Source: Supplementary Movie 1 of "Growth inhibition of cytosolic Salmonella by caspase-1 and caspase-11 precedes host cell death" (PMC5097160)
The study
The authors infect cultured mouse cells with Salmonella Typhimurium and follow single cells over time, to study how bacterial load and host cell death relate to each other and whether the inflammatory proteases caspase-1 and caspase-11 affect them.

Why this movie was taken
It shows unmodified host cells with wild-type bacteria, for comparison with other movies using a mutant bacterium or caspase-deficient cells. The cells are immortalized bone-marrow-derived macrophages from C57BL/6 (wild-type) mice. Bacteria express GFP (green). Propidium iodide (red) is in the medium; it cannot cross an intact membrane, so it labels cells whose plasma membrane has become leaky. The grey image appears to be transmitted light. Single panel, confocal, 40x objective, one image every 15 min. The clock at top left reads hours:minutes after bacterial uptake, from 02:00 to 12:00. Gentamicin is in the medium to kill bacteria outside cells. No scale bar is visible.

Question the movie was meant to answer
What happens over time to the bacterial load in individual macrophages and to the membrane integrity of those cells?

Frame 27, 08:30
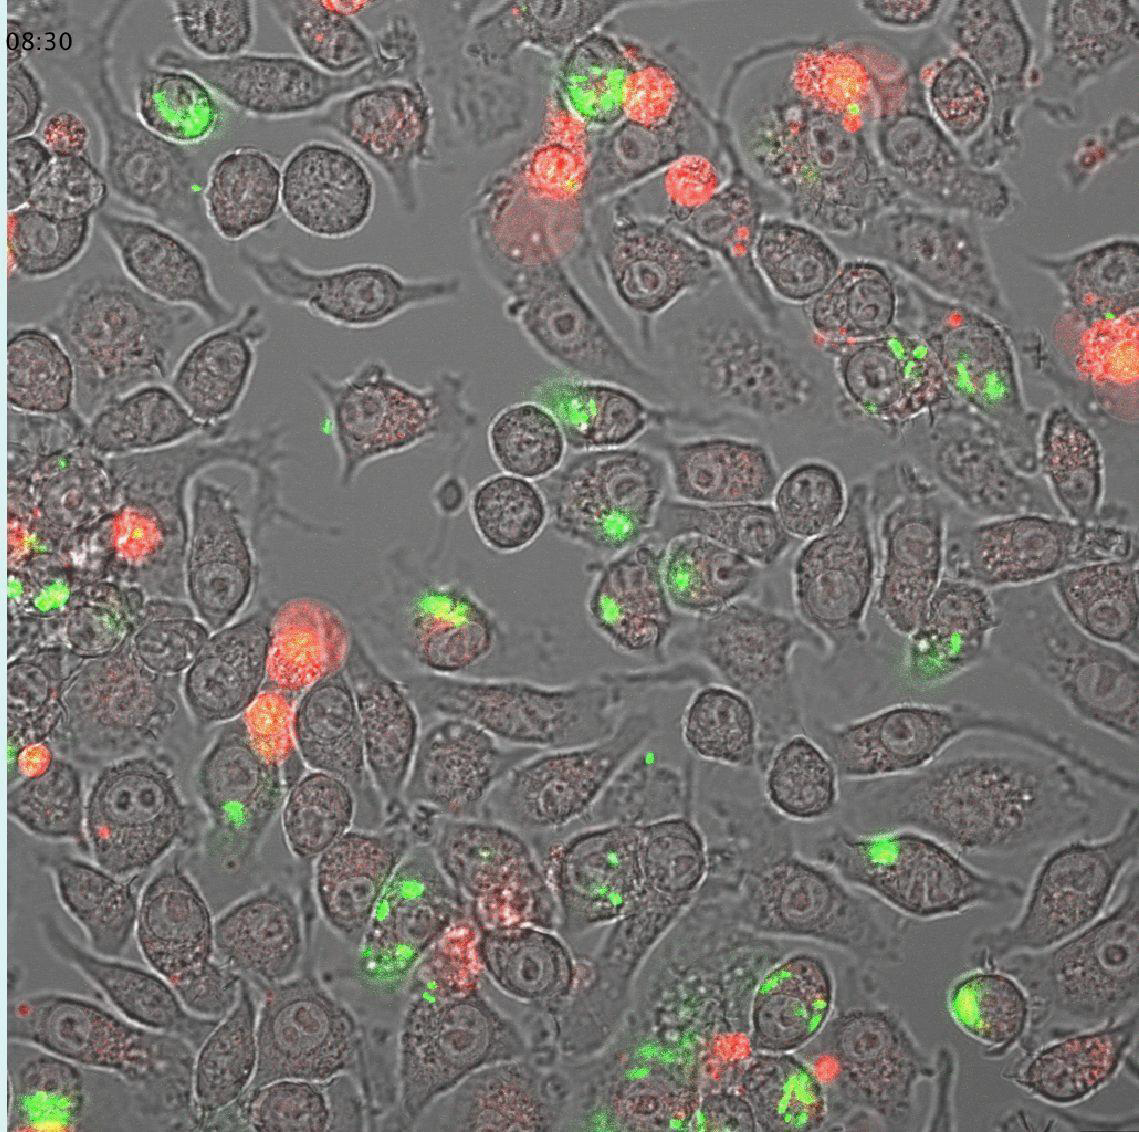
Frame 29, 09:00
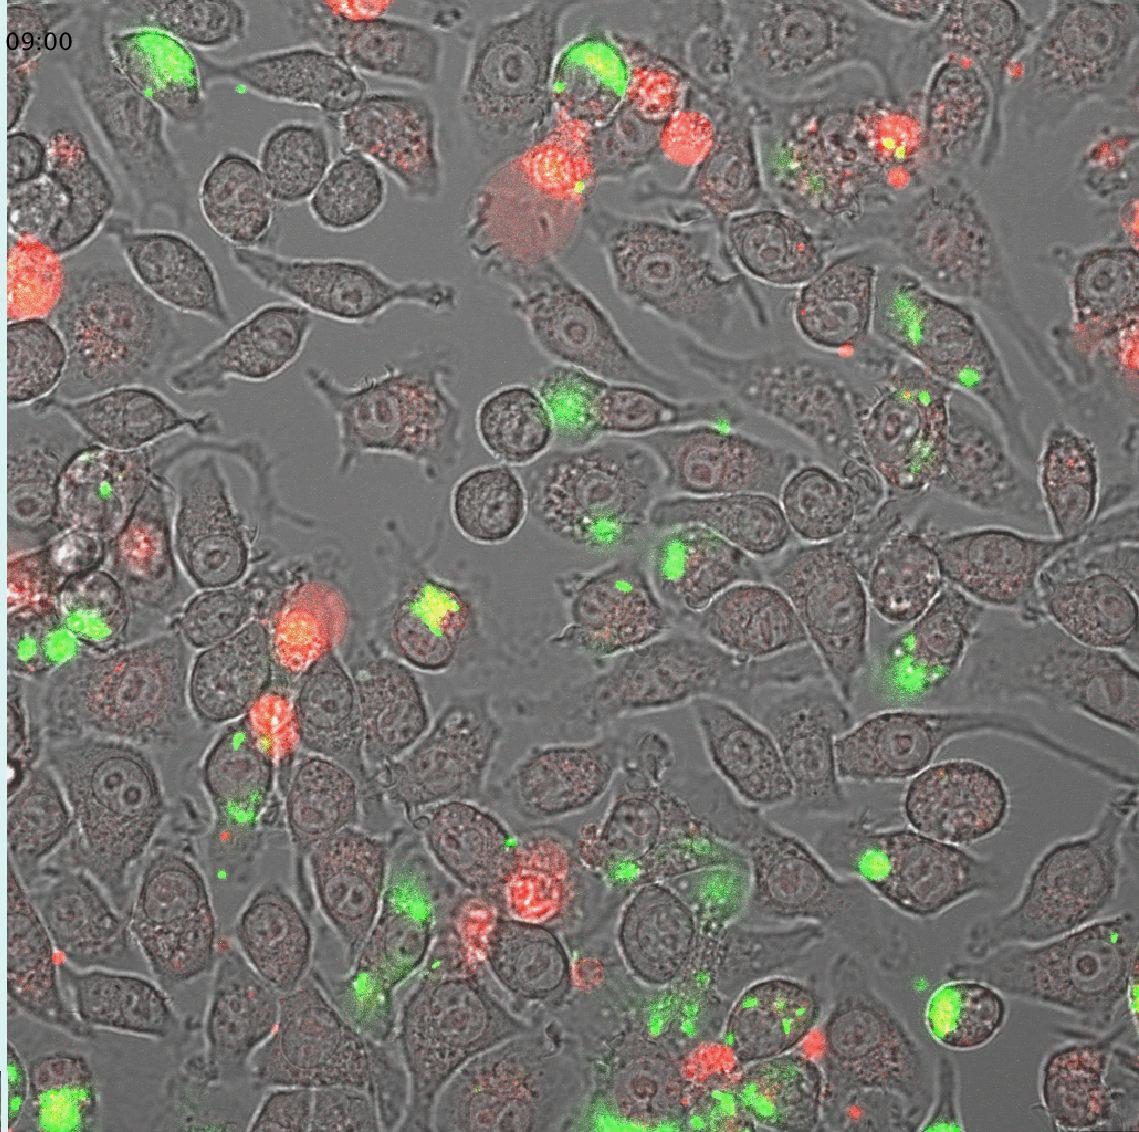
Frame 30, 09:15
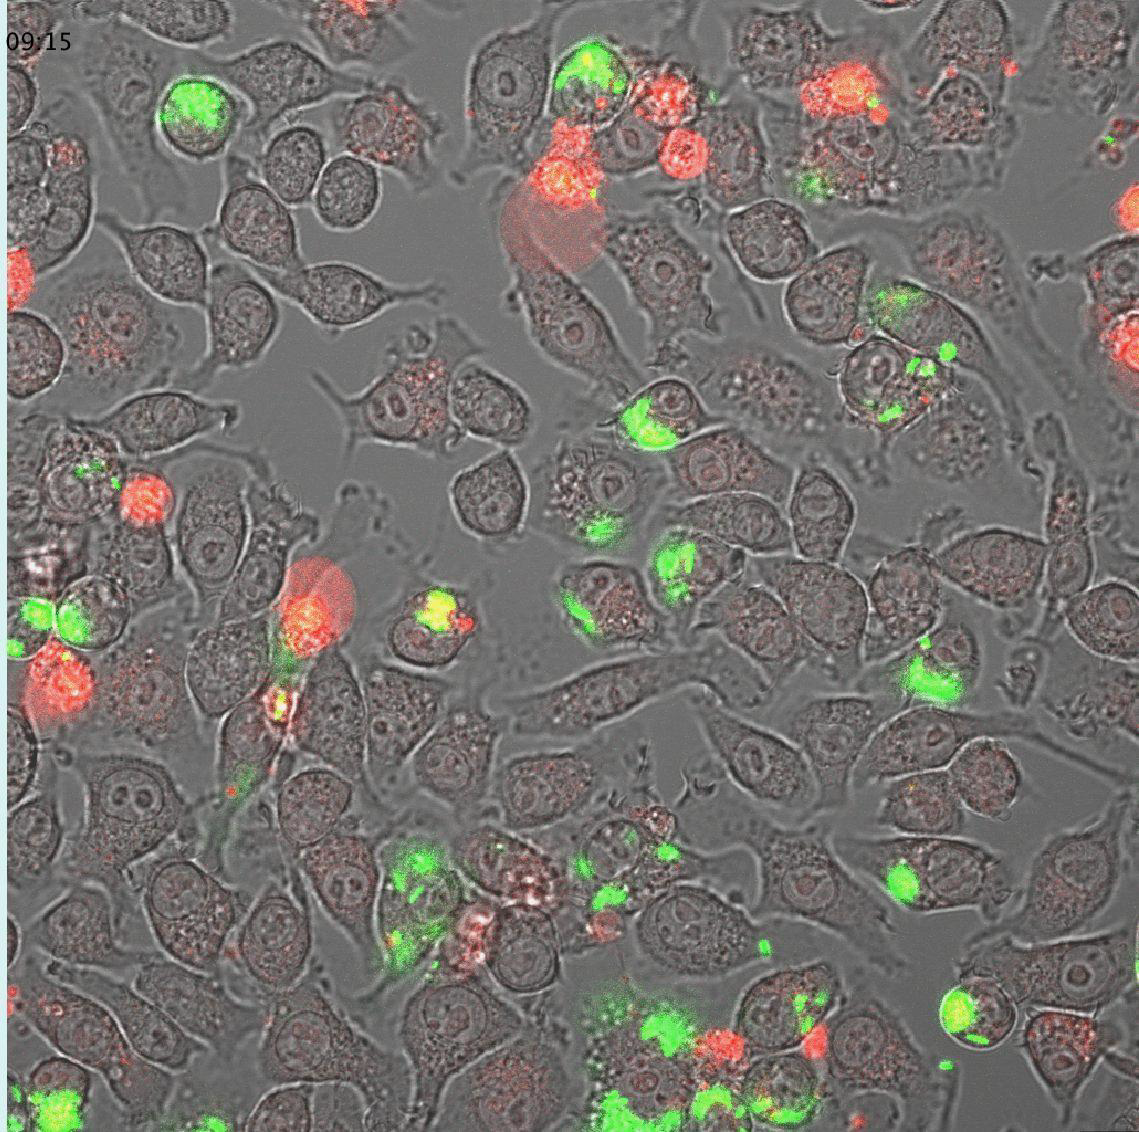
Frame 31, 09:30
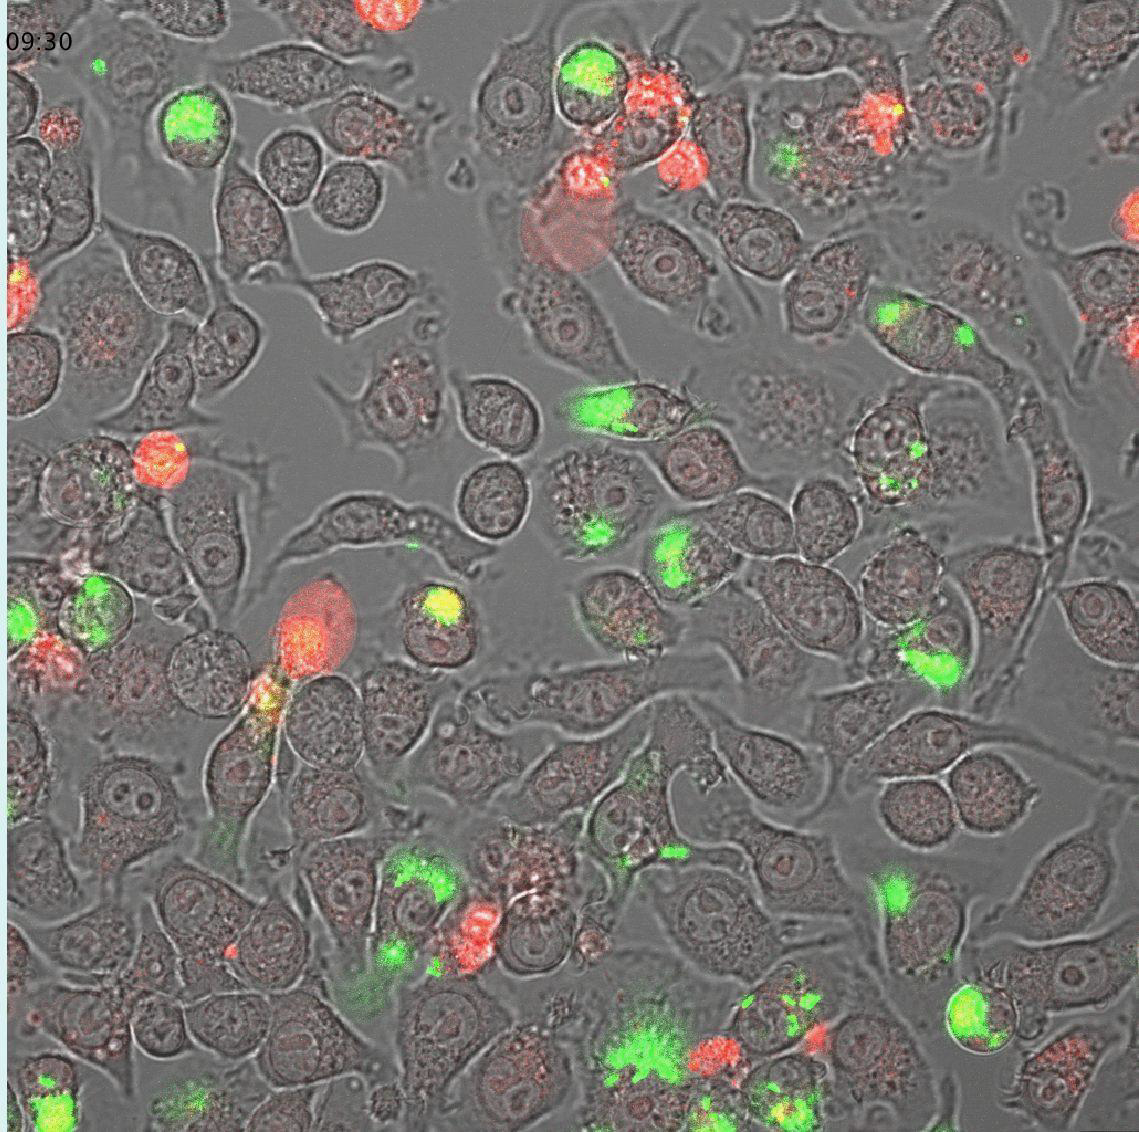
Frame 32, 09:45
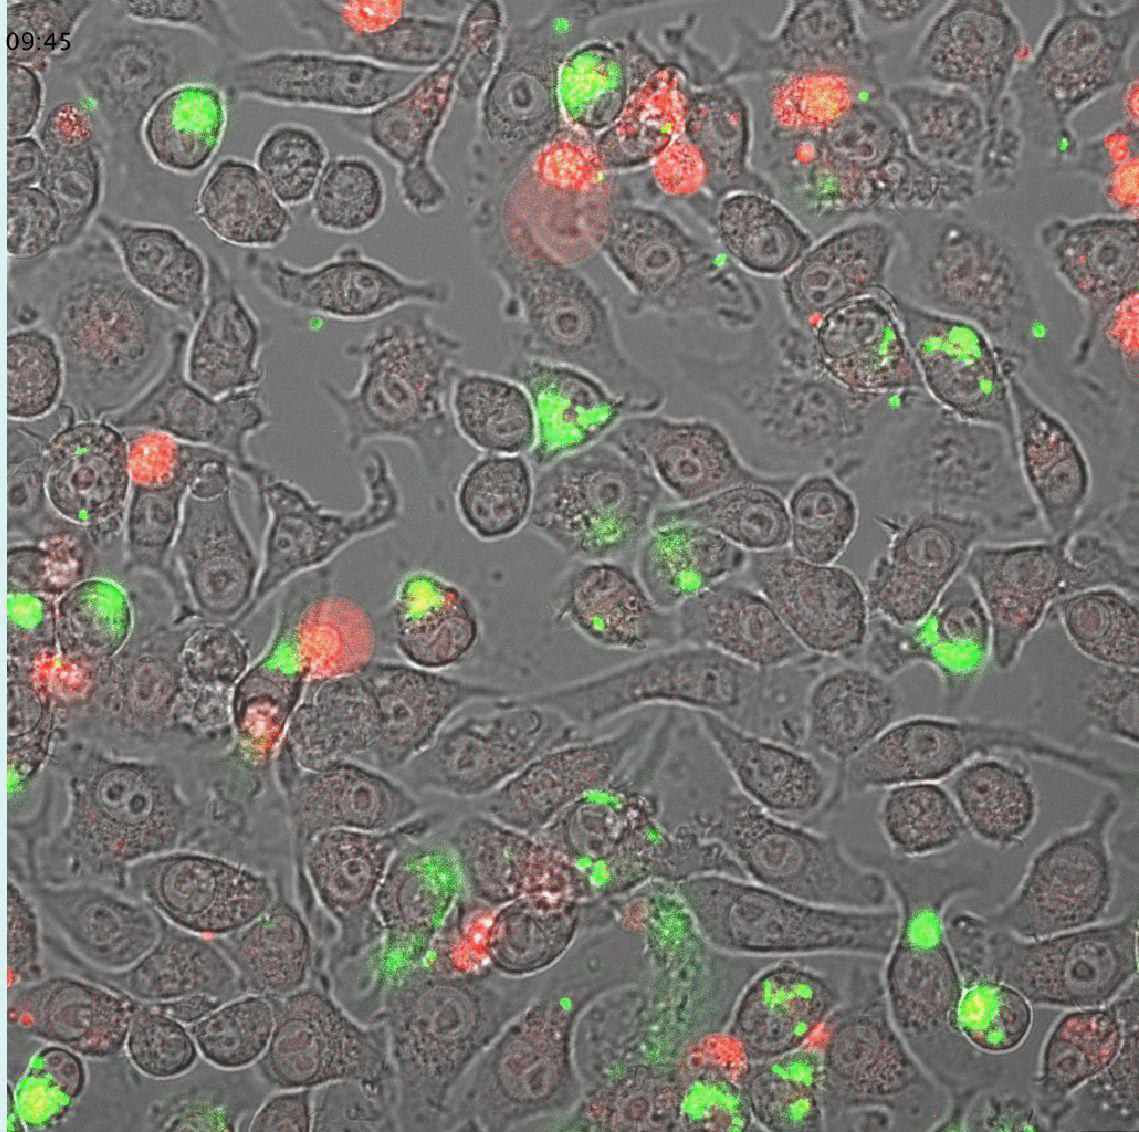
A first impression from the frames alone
Bacterial masses overlap propidium signal inside hosts whose nuclei exclude the dye. Seen: from about 08:00 the compact GFP mass in the left-centre host coincides with propidium-channel signal for hours while its nucleus stays dark. Other large GFP masses nearby, such as the lower infected host at 11:45-12:00, show little overlap, which argues against simple bleed-through, although a denser mass could bleed more. Established: propidium labels bacteria with damaged envelopes and free nucleic acid. Inference: some bacteria in these hosts may be membrane-damaged, medium dye may have entered their vacuole by macropinocytosis or transient leak, or the host may have engulfed labelled corpse material. If the bacteria are damaged, GFP load overstates live load.

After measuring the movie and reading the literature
Red dye signal overlaps some bacterial clumps
In 3 of about 32 tracked large Salmonella clumps the red "leaky-membrane" channel overlaps the green bacteria for hours while the host nucleus looks dark, but this movie cannot tell dying bacteria from green light spilling into red or from red material already inside the host.

The decisive tests cannot be run: there is no GFP-only control without PI, no unclipped channel and no z-stack. What follows establishes the overlap, not its cause.

The overlap is real but uncommon. Of 32 tracked segments of large bacterial masses, 5 ever show core red above 60, and 3 do so in most frames. In host A, beside the ballooned corpse, red inside the green climbs from 41 at frame 25 to 97 at frame 31 while the nucleus looks dark. A lower-right host builds a red core from about frame 27 to the end. A lower-left host shows overlap until frame 34 and then loses it.

Is it simple bleed-through? Partly, perhaps. Red rises with green in all four movies, and in the other masses it follows the fraction of saturated green pixels (rho 0.78). Yet masses matched for saturation have median core red 37, against 78 in these three hosts. That speaks against bleed-through alone, although clipped green could conceal much brighter bacteria.

Host A offers another source. For two hours before the channels merge, a perinuclear red patch lies mostly beside the green, and the bacteria then occupy that region. What the patch is was not tested; dye-filled endolysosomes, debris and autofluorescence all fit. My attempt to count such patches in bacteria-free cells failed because corpses contaminated it. In the lower-left host, bright PI-positive material sits at the bacteria just after a corpse occupied the spot, which suggests engulfment that was not witnessed. When that mass broke up, the red disappeared and GFP rods remained, though the cell also moved and changed focus. The lower-right host had only weak red puncta beforehand, so superposition is merely inferred there, and it is the best candidate for damaged bacteria.

The other movies do not replicate the phenomenon: 0 of 4 segments in Movie 3, and 1 of 19 in Movie 4, where it is a bacterial ball joined to a PI-positive body. Movie 2 has no large mass.

The paper uses PI to score hosts. Its Fig. 3g shows yellow-centred masses in cells marked intact, without comment. Wild-type CFU rise about 20-fold, so bacterial death is not dominant overall. The nearest paper opened shows PI staining DNA around living biofilm bacteria, so even genuine PI signal would not prove death.

My estimate is mixed superposition about 50%, damaged bacteria about 22%, bleed-through alone about 20%. The paper's load measurements should not be revised on this movie.

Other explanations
1. Membrane-damaged bacteria in an intact host, about 22%. For: excess over saturation-matched masses in 3 hosts; B's core brightens with a dark nucleus. Against: in A red lies beside the green first; no single red-labelled rod was seen; in LL red went when the mass broke up. PI must also cross host and vacuole membranes. Not excluded for B.

2. Bleed-through alone, about 20%. For: graded relation in four movies, rho 0.78, concentric core in B, continuum from other masses up to 79. Against: A's separate patch; saturation-matched masses are redder in only these hosts. Clipping leaves this open for B and LL.

3. PI on DNA or debris around intact bacteria in the vacuole, about 5%. Known in biofilms (PMC6482146); untested here.

4. Corpse above or below the host, about 3%. Applies to A from frame 36; at frames 26-34 A is laterally separate. No z-stack.

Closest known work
- PMC6482146 (passages opened), nearest: PI gives false "dead" signal in E. coli and S. epidermidis biofilms by staining DNA outside intact cells. Same: PI and green overlap that does not prove death. Differs: biofilm, SYTO 9, no host cell.
- PMC4243816 (passages opened): GFP E. coli with PI in the medium for live/dead time-lapse. Same dye pair; no macrophage.
- PMC9601186 (passages opened): PI shows Salmonella inner-membrane damage in broth, GFP reads load in macrophages. Differs: PI not used inside hosts.
- PMC4786427 (abstract only): Salmonella passes between macrophages by trogocytosis.
- PMC10837083 (abstract only): epithelial neighbours engulf Salmonella-infected enterocytes.

Left as new: only the descriptive case, 3 tracked masses in macrophages with dark nuclei. I found no paper describing it, but searches covered titles and abstracts only.

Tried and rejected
- Bleed-through as the whole answer for host A: rejected, red lies beside green in frames 18-25.
- Green halo and mass thickness as unsaturated proxies for GFP: failed; halo correlates -0.72 with red, thickness 0.16.
- Counting red patches in GFP-free cells to show that A's patch is ordinary: failed. 448 patches were found in the main movie, but the largest sit on the ballooned corpse, so the mask did not exclude corpses. A check's GFP-free percentiles masked corpses too but may share the flaw. What remains is the visible granular red in a few neighbours.
- Comparing absolute red between movies: weak, saturated fraction is 0.11 in main but 0.43-0.50 in Movies 3 and 4.
- Movie 2 as a negative control: no large masses.
- Host A after frame 35: discarded, corpse contact.

